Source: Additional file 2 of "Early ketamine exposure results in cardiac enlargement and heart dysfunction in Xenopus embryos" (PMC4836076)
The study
The authors expose Xenopus laevis embryos to the anesthetic ketamine from stage 8 (before gastrulation) to stage 21 (neural tube closed), move them to drug-free-labelled culture medium (0.3x MBS), and examine body form, heart form, heart function and heart gene expression at later stages.

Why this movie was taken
It is the ketamine-treated half of a pair; Additional file 1 is the untreated control. It shows the heart region of one live embryo at about stage 46, after about 1 min in the anesthetic tricaine. The dose is probably 0.5 mg/ml, the one used for the heart experiments, but the caption does not say. Recordings of this kind were made on a Stereo Lumar V12 stereo microscope to measure ventricular length at diastole and systole; ventricular beats were also counted over 1 min. Single view, apparently transmitted light, with no fluorescent marker described; colours are natural. 60x magnification. No clock, scale bar or labels are visible in the frames supplied; the frame interval is not stated.

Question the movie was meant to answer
What do the size, beating rhythm and contraction of the heart look like in an embryo exposed to ketamine early in development?

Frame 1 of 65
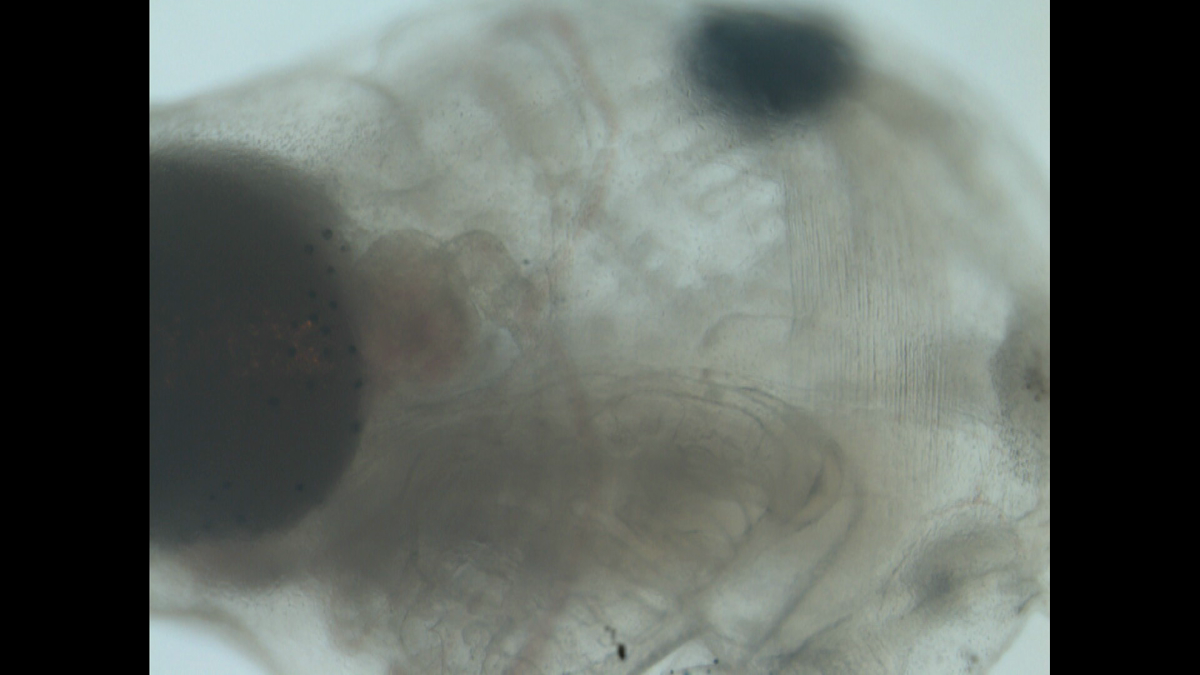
The system is the three-chambered heart of a young tadpole, lying in the ventral midline between the gill baskets and the gut. In Xenopus at this stage, venous blood normally passes through the sinus venosus and atria into a single trabeculated ventricle, which ejects it through the outflow tract to the aortic arches. Pacemaker activity in the sinus venosus drives the beat, and calcium entry couples each action potential to contraction.

Ketamine was present while heart precursors were being specified and patterned, and was withdrawn well before beating starts. Any defect here would therefore more likely reflect altered heart building than acute block. Tricaine, which inhibits voltage-gated sodium channels, quiets the skeletal muscles but may also change the heart's rate or force; in axolotls it raised heart rate (PMC5617899).

The heart has formed recognizable parts: a rounded ventricle, reddened by haemoglobin in its blood, abuts the dark, pigment-dotted abdomen, and a paler, bulging segment toward the head is probably the outflow tract. Reddish vessels in the branchial region suggest blood has reached the arches. Parallel fibres of probable hyoid or jaw muscle span the floor of the head beneath the eye, so differentiated muscle is present. The ventricle contains blood, but one frame cannot establish its phase, rhythm or contractile strength, or whether it is abnormally sized without the control.

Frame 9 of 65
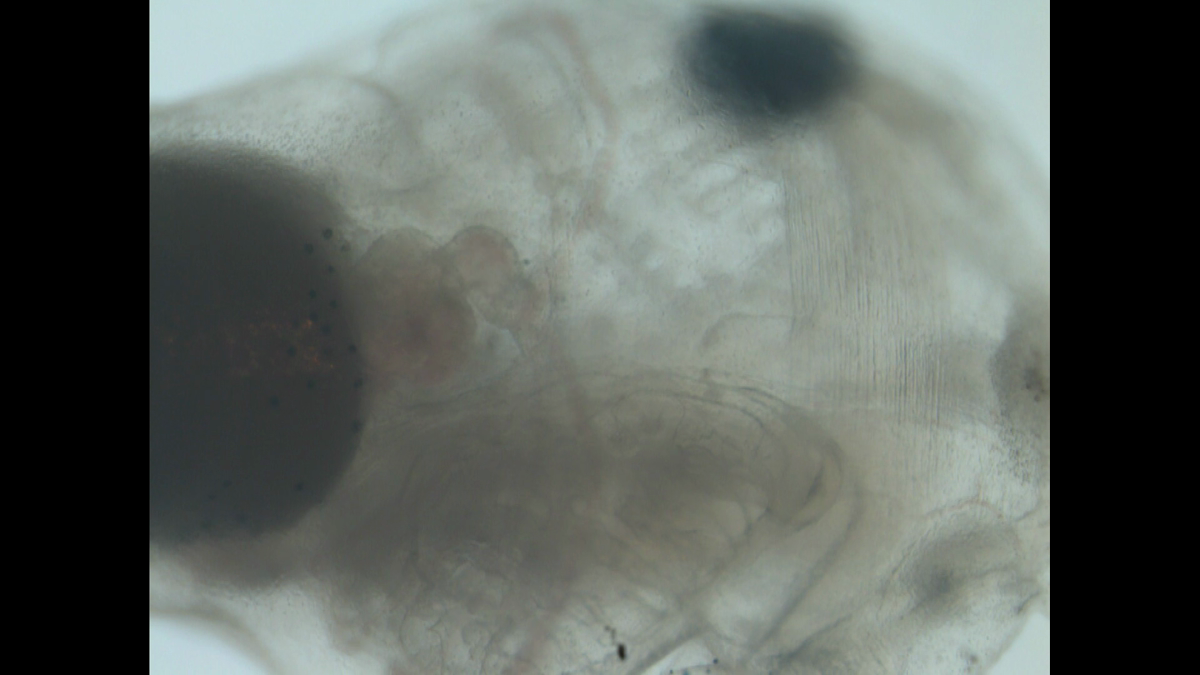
The heart is beating and has carried blood forward through part of a cycle. Ventricular myocytes probably contract after calcium-triggered activation, raising pressure enough to drive blood into the outflow tract. The ventricle first becomes redder, consistent with late filling. Its redness then weakens as the neighbouring bulged segment, initially pale, swells slightly with blood and becomes reddest. That segment is paling again by the current frame, while some blood remains in the ventricle.

This order, ventricle first and headward segment second, strengthens its identification as the outflow tract; an atrium filling the ventricle would be expected to show the reverse. Its fading suggests that blood is moving on toward the arches, probably helped by recoil or contraction of the outflow wall, although entry into a particular arch is not resolved.

Ventricular emptying looks incomplete, with only modest change in its outline. Whether that reflects ketamine-altered development, tricaine depression or normal residual volume needs the control. One passage of blood cannot establish rhythm.

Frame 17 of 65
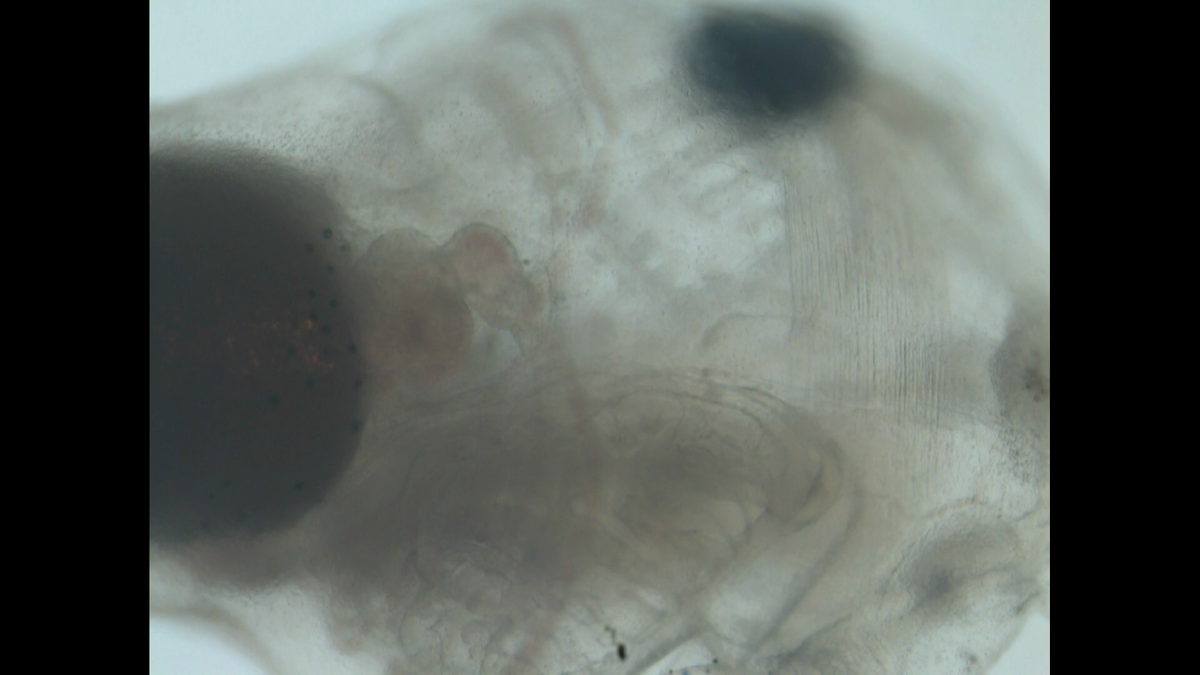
The heart repeats its ejection in the same order, so the ventricle and outflow tract are coupled and not beating independently. The ventricle refills first on the side next to the abdomen; that side then pales as the headward part becomes reddest, around frames 12 and 13. It then contracts: by frame 14 the outflow bulb fills and widens, staying red through frame 17. The bulb goes from pale to full within about two frames, so once ejection starts the ventricle transfers its blood quickly. The outflow empties later, consistent with the slow conduction known in outflow myocardium, though elastic recoil could contribute.

The bulb is already clear at frame 10, whereas its distal limb becomes faintly redder only at frames 12 and 13, as the next ejection begins. That limb therefore does not show where the earlier blood went. The refilling ventricle shows no obvious return, so valves or endocardial cushions probably limit backflow, but a small leak could go unseen.

The heart repeats its outflow phase after eight to nine frames. Two ejections suggest regularity but give no rate without a frame interval. The ventricle again keeps blood after ejection, so incomplete emptying recurs.

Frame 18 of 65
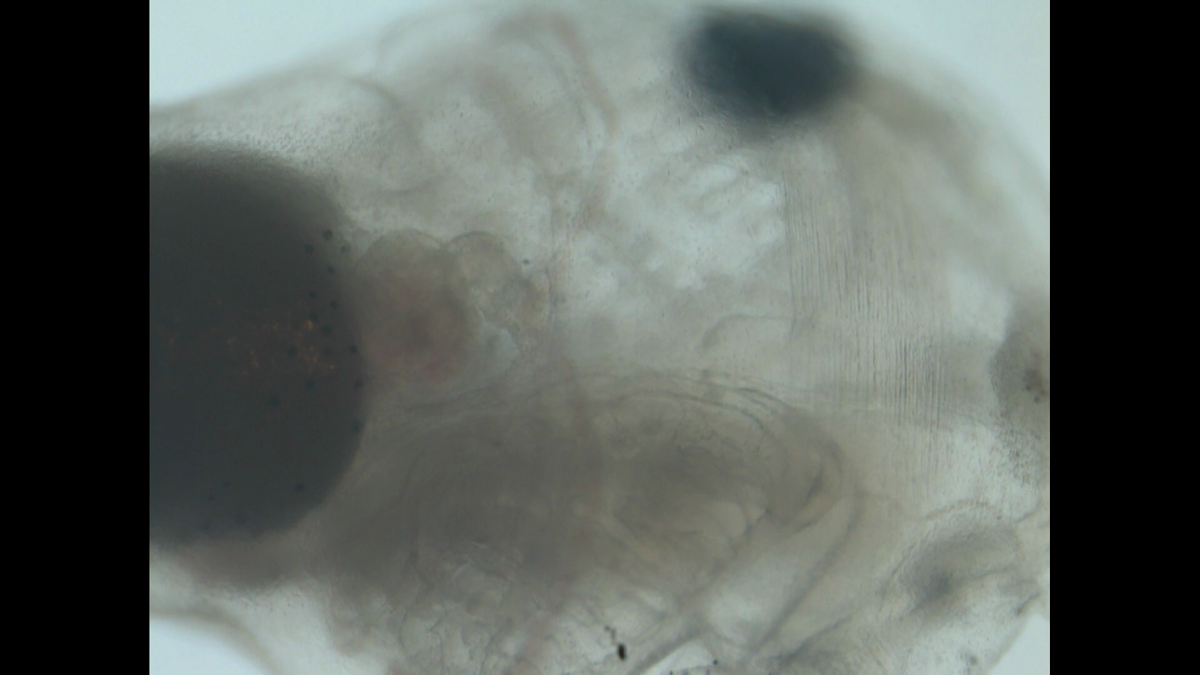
The outflow tract empties as the ventricle enters early diastole, so the two chambers are again in opposite phases. The proximal bulb, which held blood from about frame 14 through 17, loses most of its redness and narrows within one frame. Holding blood and then releasing it fits delayed contraction of the outflow myocardium, but elastic recoil once ventricular pressure falls could do the same; one frame is too coarse to separate them.

Meanwhile the relaxing ventricle broadens slightly toward the outflow, and the chamber reddens most on the side next to the abdomen, away from the bulb. That placement favours fresh blood arriving from the inflow side, through atria that are not clearly separable here. Some backflow from the outflow cannot be excluded, because the two changes coincide and no valve is resolved; the distal limb does not redden clearly enough to trace where the blood went.

This phase matches the clearing seen around frame 9, supporting a repeat of just over eight frames.

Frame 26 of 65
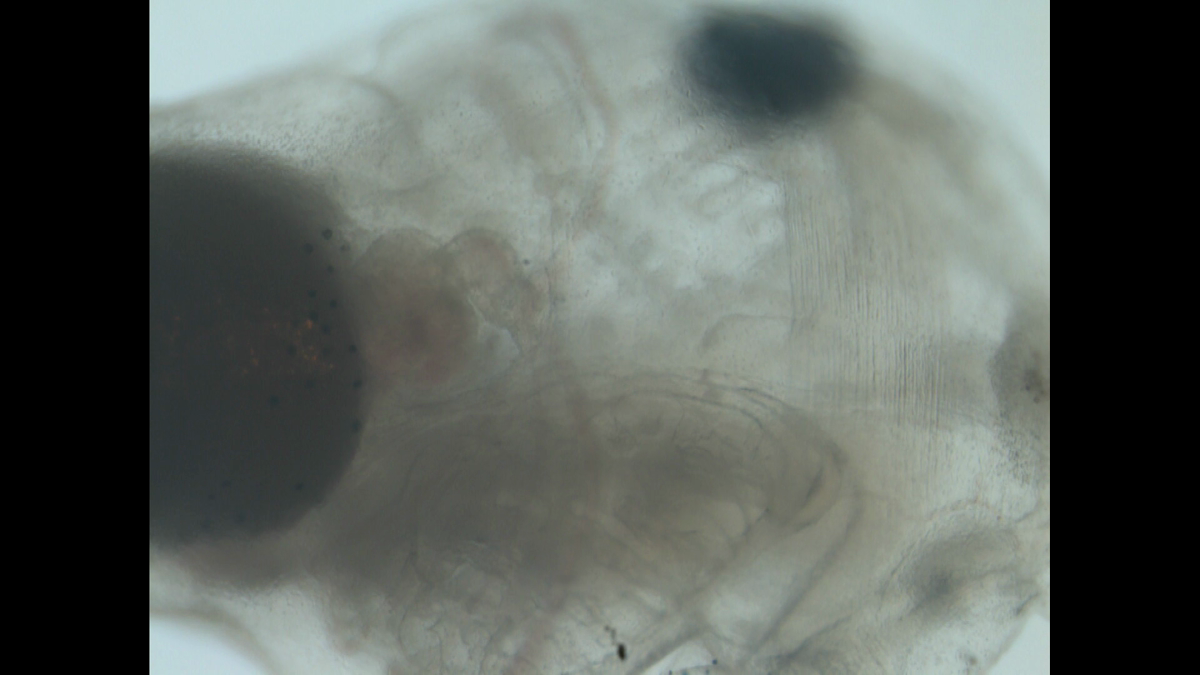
The heart makes its third ejection with one outflow filling per ventricular emptying, so conduction from ventricle to outflow has not dropped a beat. The relaxing ventricle first fills next to the abdomen, at frames 18 to 20. That side then pales while the headward part becomes reddest near frames 21 and 22, so blood is shifting toward the outflow as the bulb starts to swell at frame 22. The headward ventricle fades afterwards; the bulb stays full through frame 25 and is clearing by frame 26.

At frame 19, just after the previous clearing, the distal outflow limb became redder while the bulb stayed pale. This is compatible with blood moving toward the arches, but the change is faint and reflux from them could look the same.

Outflow filling recurs about eight frames after frame 14, and clearing eight to nine frames after the last, suggesting steady pacemaker firing over this short stretch. The ventricle's outline again changes little, so residual blood is a consistent feature; whether ketamine exposure, tricaine or normal physiology explains it remains open.

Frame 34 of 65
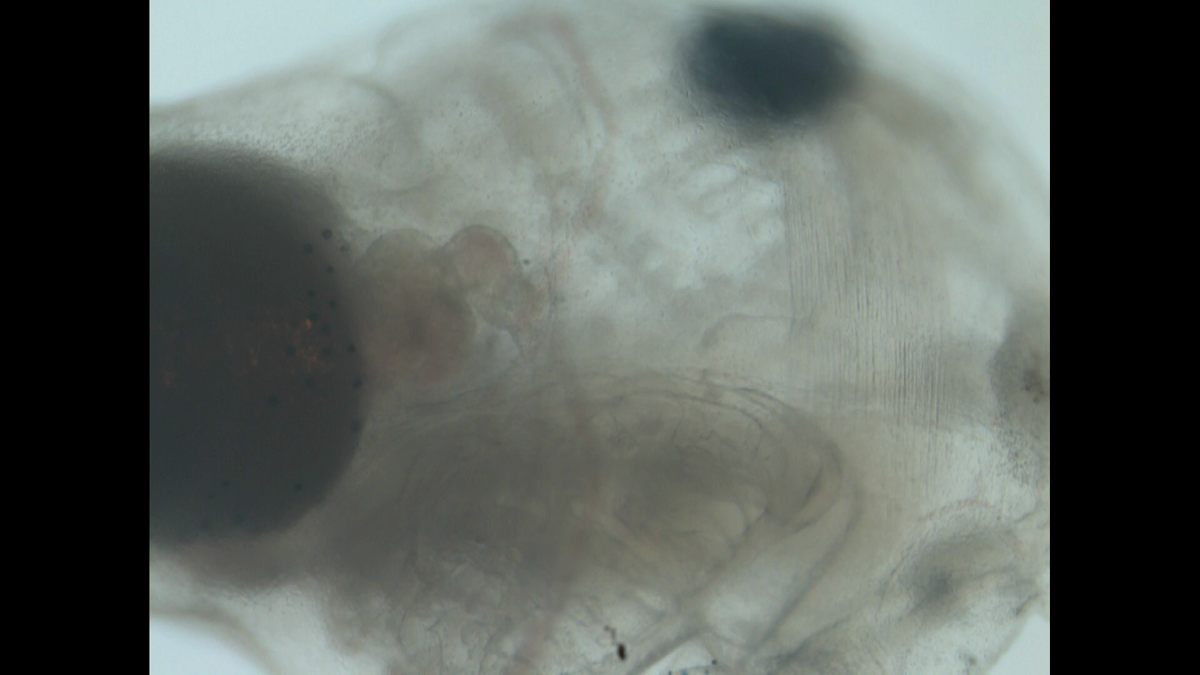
The heart makes its fourth ejection, and the outflow tract again fills once per ventricular contraction. After the bulb drains and narrows by frame 27, the abdomen side of the heart is well filled. That side pales at frames 29 and 30 as the headward ventricle reddens, and the bulb begins to widen with blood at frame 30. The bulb keeps reddening to about frame 33, slower than in the second ejection, so delivery probably continues as the ventricle squeezes. By frame 34 the bulb is paling but is still about as wide as at its fullest, so its wall has not yet drawn in measurably.

Outflow filling has now begun near frames 14, 22 and 30, a steady spacing that supports regular pacemaker firing and one-to-one conduction in this anesthetized embryo.

The lobe nearest the bulb is not a silent part of the wall. It gains redness at about frames 26 to 28, while the bulb clears, and loses it by frame 30, just as blood enters the bulb. It therefore seems to take blood in and pass it on, as the filling side of the ventricle would, or an overlapping atrium. The ventricle again retains blood, and its outline moves little.

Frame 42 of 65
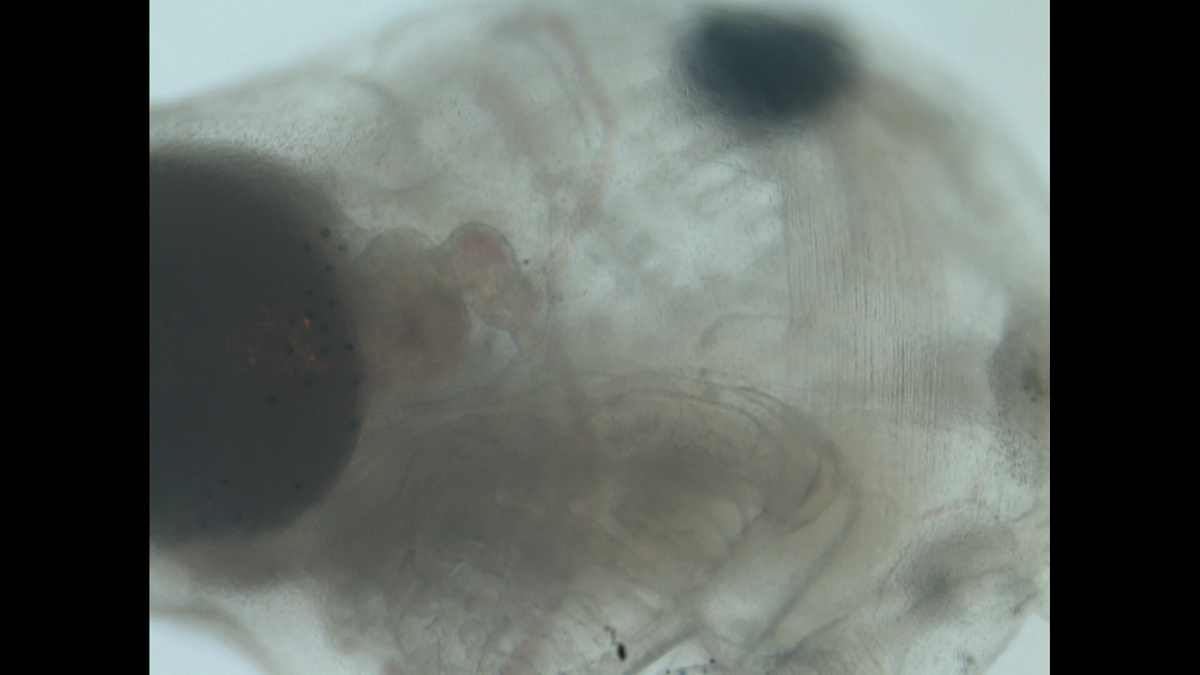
The heart makes its fifth ejection, again with one outflow filling per ventricular contraction. The proximal bulb is nearly clear by frame 35 while the lobe and the abdomen side of the heart are reddest, through frame 37. Both pale at frame 38 as the headward ventricle reaches its peak, so blood is moving toward the outflow. Contraction then reddens and widens the bulb from about frame 39, with the strongest filling at frames 41 and 42. This onset falls about nine frames after the last, so pacemaker firing and ventricle-to-outflow conduction remain regular.

The distal limb becomes faintly redder at frames 38 and 39, when the bulb has been clear for some three frames and the next ejection is starting. That timing does not fit simple delivery of the blood that left the bulb earlier; early ejection, reflux from the arches or movement of the limb could each produce it. By frame 42 the distal part has paled while the proximal bulb is still full, perhaps because cushions or a valve separate them.

The ventricle's headward margin draws back slightly from the outflow, showing some shortening, but blood again remains inside.

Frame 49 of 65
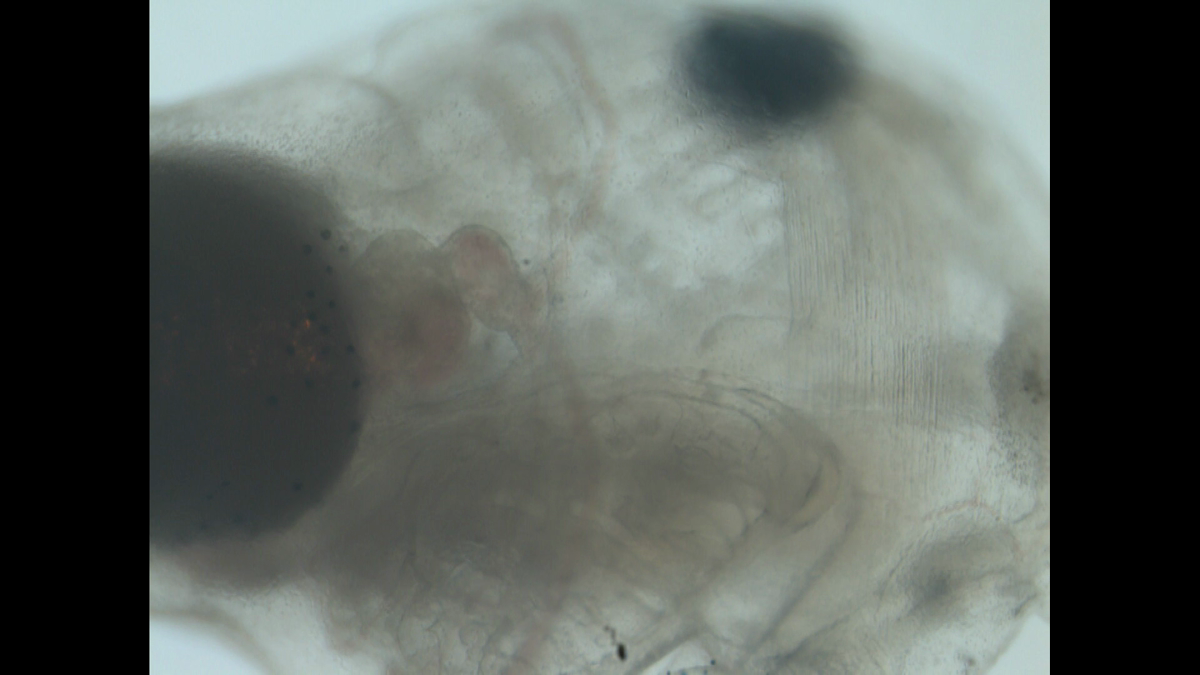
The heart makes its sixth ejection. The outflow bulb pales and narrows from frame 43 until it is nearly clear at frame 45, while blood collects on the abdomen side of the heart and in the lobe nearest the bulb. Both of those lose their redness at frame 46 as the headward ventricle becomes reddest, at frames 46 and 47. The ventricle is then delivering to the outflow: the bulb starts to round out at frame 47 and is red by frame 49 as the ventricle fades. Widening and reddening advance together, which suggests that blood driven by ventricular pressure stretches the outflow wall.

Filling onsets near frames 14, 22, 30, 39 and 47 average between eight and nine frames apart, so pacemaker firing stays regular and every visible ventricular beat reaches the outflow.

The lobe again fills while the bulb empties and gives up its blood just before the bulb fills. This pattern argues against a thick or unfilled piece of wall. It suits an overlapping atrium emptying into the ventricle, though the base of the ventricle being squeezed first would look similar. The ventricle again retains blood, without visible progressive weakening.

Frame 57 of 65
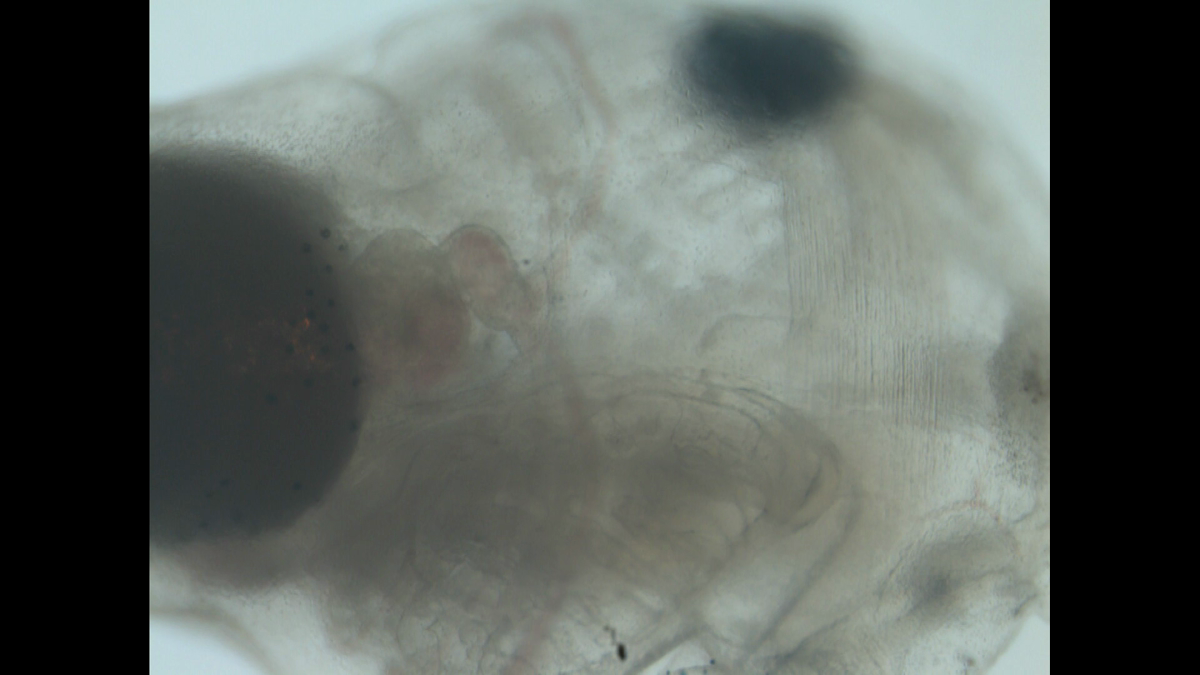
The heart makes its seventh ejection, so rhythm and ventricle-to-outflow conduction still hold. The outflow bulb is full through about frame 51, then loses most of its blood by frame 52 and is narrow and nearly clear at frames 53 and 54. Its distal limb is only faintly red meanwhile and is reddest at frames 55 and 56, as the next ejection starts, so it does not clearly trace the blood that left the bulb.

The heart refills first on the abdomen side and in the neighbouring lobe, reddest near frame 53. Blood is then concentrated deep in the ventricle at frame 54, perhaps in the lumen and spaces between trabeculae, and lies in the headward part by frame 55. The ventricle then contracts; by frame 56 the bulb has widened and reddened, and it reddens further by frame 57 as the ventricle fades. Filling begins near frame 55, about eight frames after the last.

Frames 49 and 57 match closely in phase and bulb size, so the beat shows no obvious fatigue. Regular beating does not establish normal force: the ventricle again keeps blood and shortens little, and only the control could tell whether that is abnormal.

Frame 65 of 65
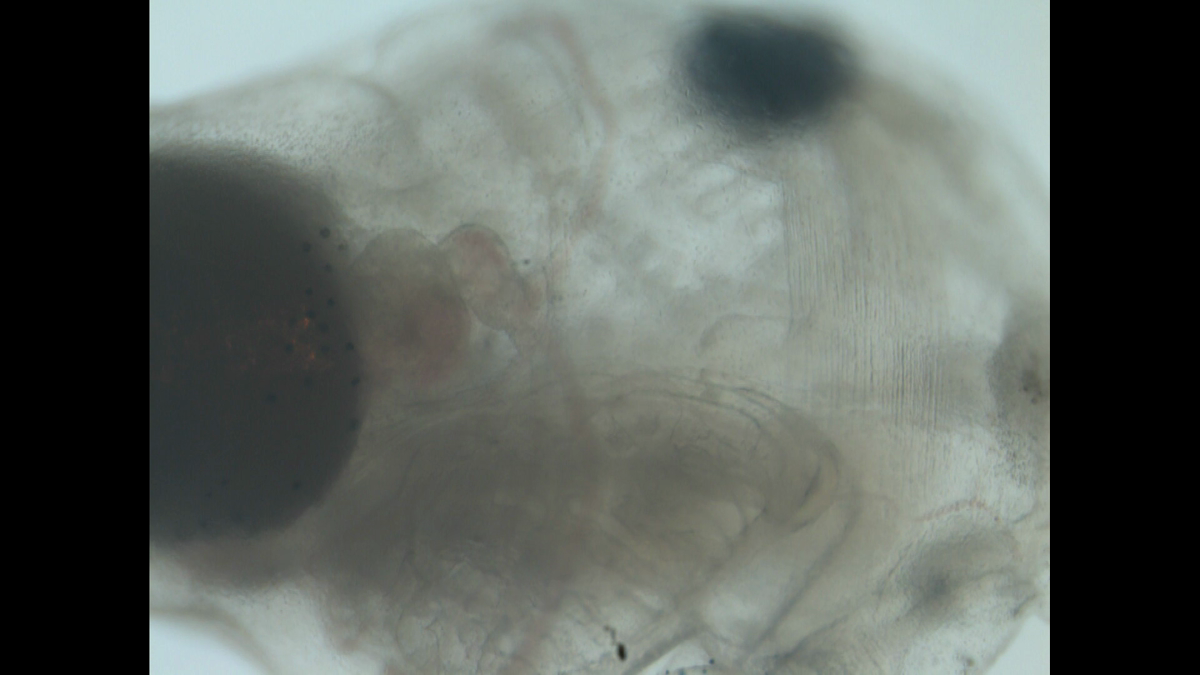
The heart begins its eighth ejection, with the outflow tract still following the ventricle one to one. The outflow bulb is fullest at frames 58 and 59, then pales at frame 60 before its wall draws in, and is nearly clear and narrow by frames 61 and 62. Loss of redness ahead of narrowing suggests that blood is already leaving before the wall has moved much; slow wall contraction and elastic recoil both remain possible. The abdomen side of the heart and the lobe refill meanwhile, reddest near frame 61, and give way to a red headward ventricle by frame 63.

At frame 64 the bulb is only starting to fill and is still narrow; by frame 65 it is both wider and redder. The two changes go together, as expected if ventricular pressure drives blood in and stretches the wall.

Filling again begins eight to nine frames after the last, so pacemaker firing and conduction look regular throughout. The ventricle still retains blood and its outline changes little. Whether that weak-looking shortening or the heart's size reflects early ketamine rather than tricaine or normal physiology needs the paired control.

